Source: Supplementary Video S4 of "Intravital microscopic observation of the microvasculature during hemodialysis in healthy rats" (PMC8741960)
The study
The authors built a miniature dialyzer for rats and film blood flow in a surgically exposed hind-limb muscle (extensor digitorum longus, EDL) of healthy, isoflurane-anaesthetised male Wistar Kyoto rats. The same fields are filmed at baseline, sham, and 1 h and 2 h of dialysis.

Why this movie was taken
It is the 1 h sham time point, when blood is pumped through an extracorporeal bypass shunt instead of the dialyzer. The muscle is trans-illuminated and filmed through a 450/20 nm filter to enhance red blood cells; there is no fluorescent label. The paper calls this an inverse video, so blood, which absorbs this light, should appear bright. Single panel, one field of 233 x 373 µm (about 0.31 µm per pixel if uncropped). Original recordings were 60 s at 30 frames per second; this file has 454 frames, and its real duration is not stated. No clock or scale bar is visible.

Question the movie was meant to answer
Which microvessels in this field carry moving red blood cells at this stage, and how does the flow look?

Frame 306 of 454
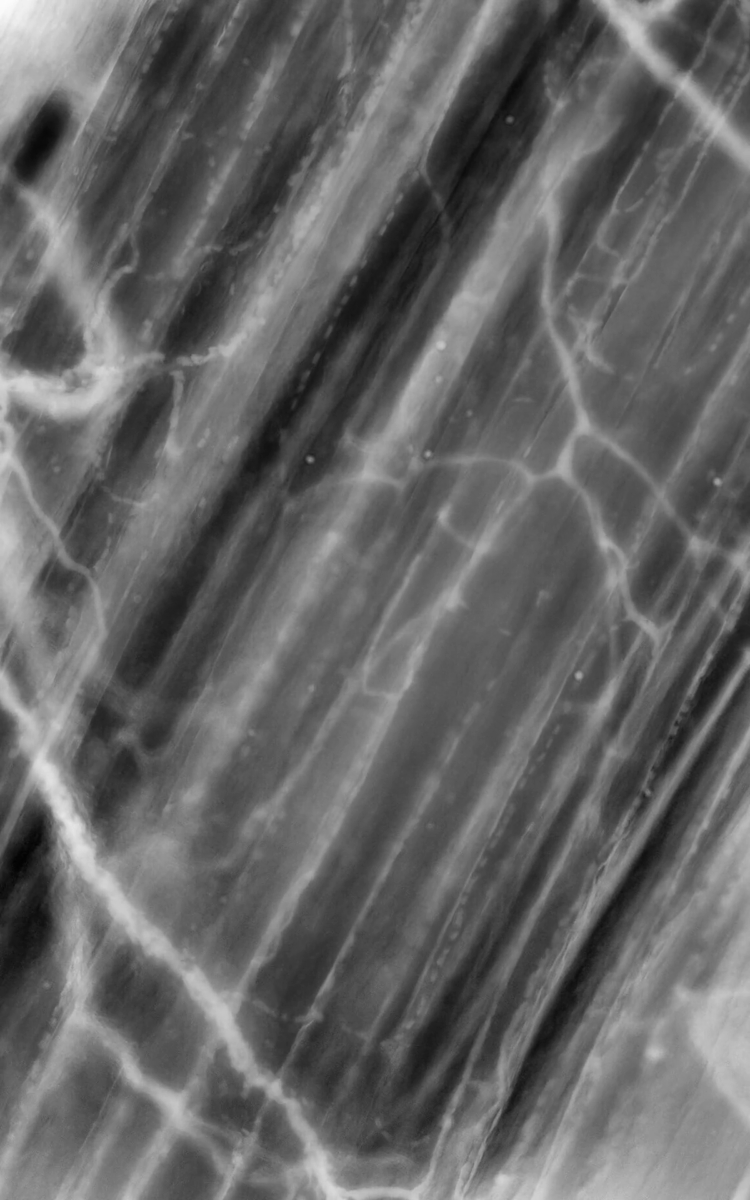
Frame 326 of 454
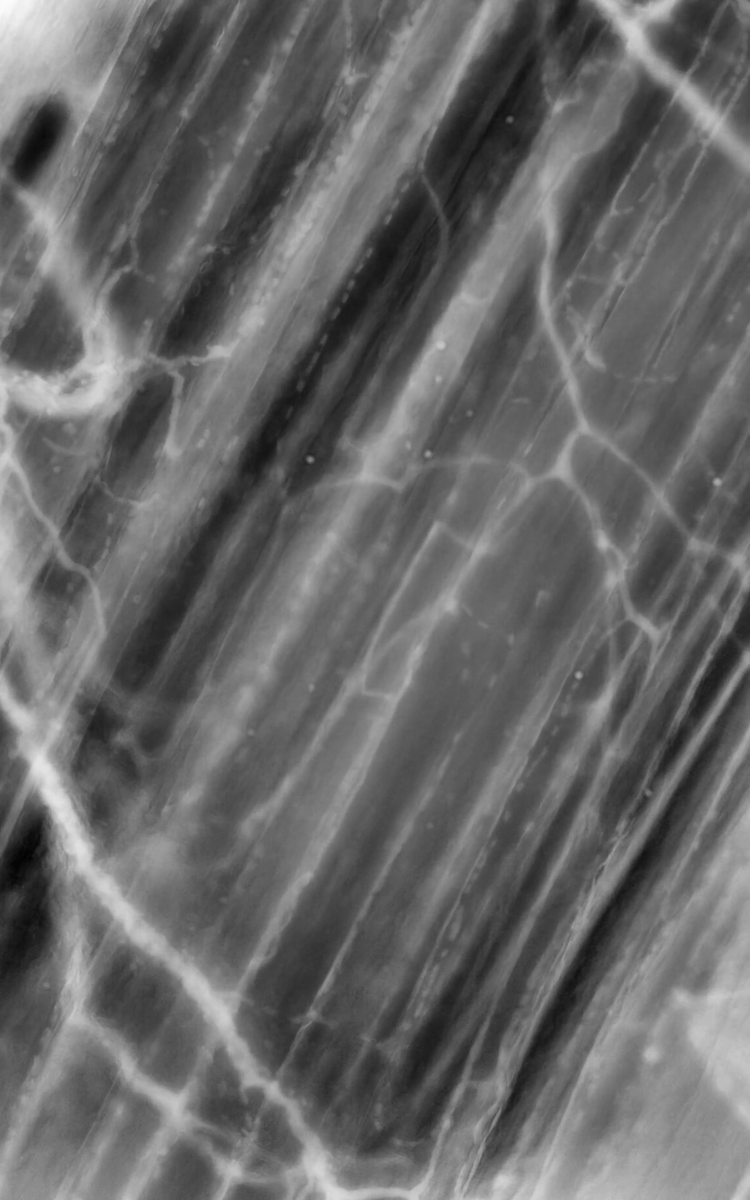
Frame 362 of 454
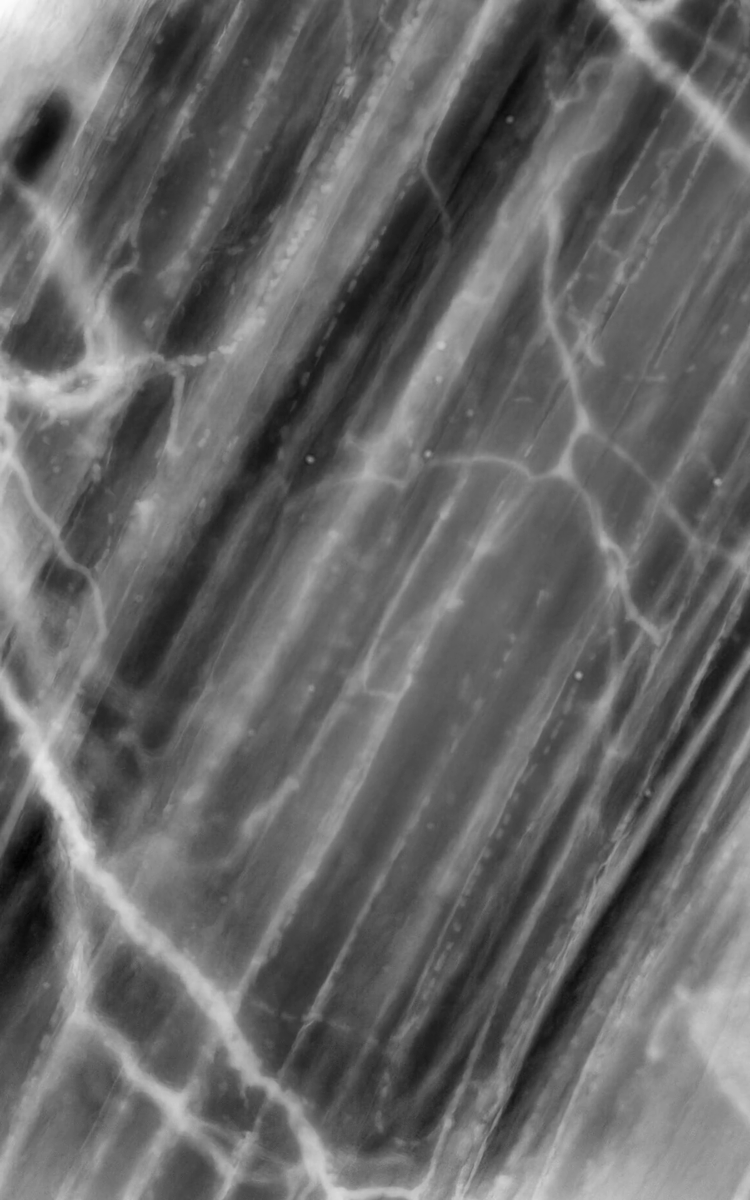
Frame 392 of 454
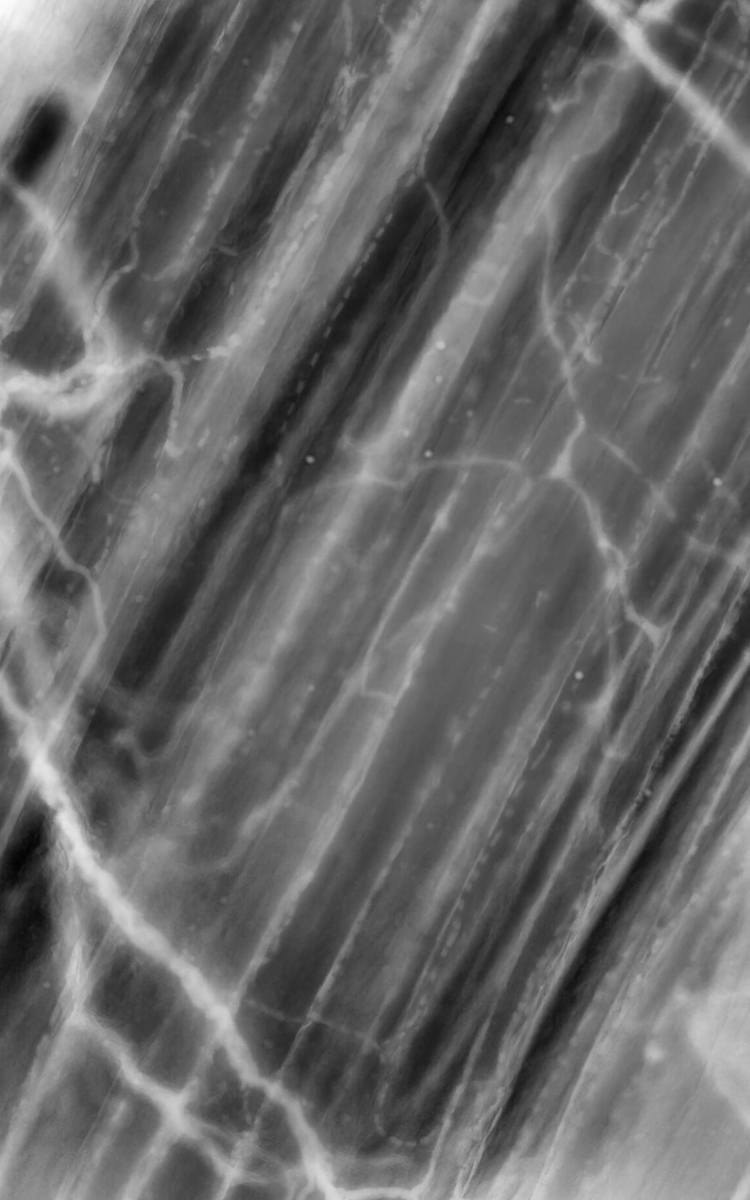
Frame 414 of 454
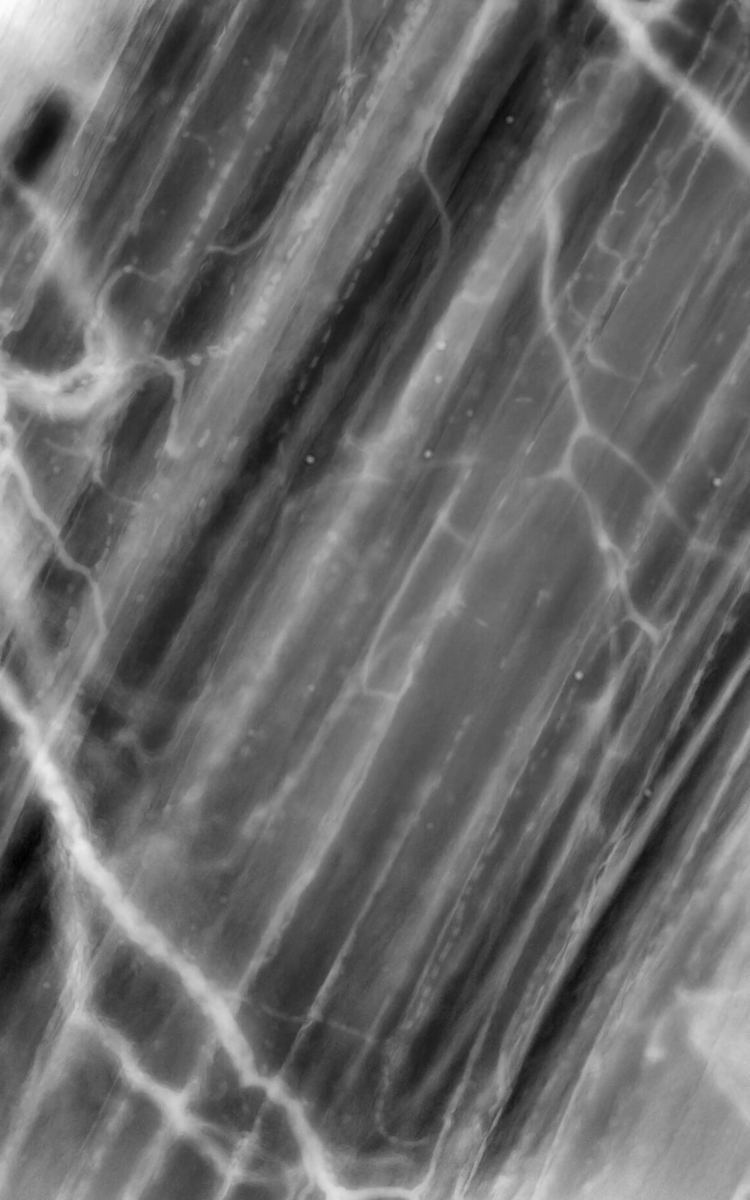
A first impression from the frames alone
One capillary limb stays almost stalled and full of cells after its supply branch has recovered. The limb carried gaps and cells briskly early on. After the field-wide slowing it becomes a nearly complete outline (324-326, 363, 428-441) whose cells scarcely advance, while by 429-454 the feeding branch again carries cells past its foot. Slowing and recovery therefore do not follow the same path in this segment. A limb that bridges two points of similar pressure can stall when small pressure changes remove its driving difference. A column packed with cells also has higher resistance and could hold the stall. Cell aggregation at low shear or a leukocyte plug are other options. This is a possible small-scale model of flow that returns to the tissue but not to every capillary.

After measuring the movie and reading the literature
Capillary limb restarts with its neighbours
A muscle capillary that looked frozen and packed with cells in still frames was carrying blood again within about ten frames of its neighbours speeding up; the same vessel, filmed at the next time point, did stay nearly stalled while neighbours recovered, then ran the other way.

First, what stands against my conclusion. The top 60 pixels of this capillary limb show upward flow in only 1 of 6 windows after the recovery, and two windows fit motion the wrong way. An unseeded tracker found 2 upward, 1 downward and 5 static tracks, though it also called most tracks static when the limb was plainly moving. The evidence is one limb, one recovery, one film.

The question was whether this hooked capillary in rat leg muscle stayed stalled and packed after its feeding branch recovered. The slowing is real and shared: limb, feeding branch and a sibling capillary all drop to about 1 pixel per frame or less. At about frame 405 they quicken together. The middle of the limb then moves upward in 5 of 6 windows and the lower part in 4 of 6. Two of two followed gaps climb at 2.2 and 3.7 pixels per frame, the first quickening between about frames 399 and 410 as the neighbours do. A plasma bolus parked in the outgoing link clears at about 408. The limb-to-feeder ratio is 0.62-0.79 during slowing and 0.60-0.94 in recovery, with 0.45 in two of four trough windows, so there may be a short extra slowing but no sustained lag.

Stills mislead because the limb becomes bright and even, so frames 12 apart look nearly the same. A packed moving column and a packed stopped one look alike; the gaps separate them. That brightness reflects crowding is inferred.

One hour into dialysis (S5) the same limb really is near-stalled. Its packets creep toward the foot (5 of 5 bright tracks) while neighbours slow and recover, then reverse at about frame 296 and the limb fills with cells. It was mostly plasma while stalled, which argues against a packed column. This is one event; a small pressure difference across a connecting vessel would explain it, but no pressure was measured. The nearest paper I opened, PMC11757897, models such vessels with a low-cell state and two flowing states. In S6 no flow signal was found on the expected line.

All six figures and the supplement were viewed; none follows a single vessel in time.

Next: track the S5 limb against both junctions at a known frame rate, and count how many connecting capillaries reverse.

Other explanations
1. Persisting stall of the whole limb by a packed column or aggregates: about 5%. Predicts fixed gaps; 2 of 2 move. In S5, where a stall is seen, the limb is mostly plasma while stalled (cell-bright fraction 0.29-0.40) and 0.87-0.99 after release.
2. Stall or back-flow confined to the top 60 px: about 5%. Fits a check's top-segment results; hard to reconcile with gaps climbing beneath it unless there is an unseen exit.
3. Leukocyte or plug contributing to the slowing: about 5%; a long dark bolus precedes the dense train, but plasma and a white cell cannot be separated without a label.
4. Small pressure difference across a bridging segment: may add to the trough (ratio 0.45 in 2 of 4) and is the leading untested idea for S5. Upper segment creeps backwards at 320-390.
5. Drift, focus, repeated frames: <2%.

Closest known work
PMC11757897 (opened, passages), nearest: models with a redundant connecting vessel have one equilibrium with little flow and few or no red cells, and two with cells and flow in either direction. S5 resembles this; left as new would be one in vivo event in one muscle capillary, mechanism untested.
PMC9270315 (opened, passages): redundant-vessel model, oscillations; theory.
PMC6750893 (opened, passages): red cells and flow fluctuations in brain networks.
PMC8087980 (opened, passages): rat muscle; capillaries stopped >=10 s counted as non-flowing.
PMC13681361, PMC13334891: titles and abstracts only.
Coupled slowing and restart of connected capillaries is ordinary (established knowledge).

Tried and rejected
A check failed and a check is void (I sliced the frame axis); redone in a check. The correlation estimator read near zero in the late limb, which would have favoured the finding; it is dominated by fixed background, so slanted fits with the local median removed and gap tracks were used. The unseeded tracker failed its own control at 330-385. Tissue line at -14 px carries a vessel signal and is not a clean control. S3 velocities rejected for poor correlation. My first report called the right hook unrelated; it arises from the same feeding node. Shuffled nulls used 20-40 permutations. Fig. 3 matching was by eye. Frame rate of the file is unconfirmed, so speeds stay in px/frame. Cannot be run from these files: pressure, cell identity, a second animal.

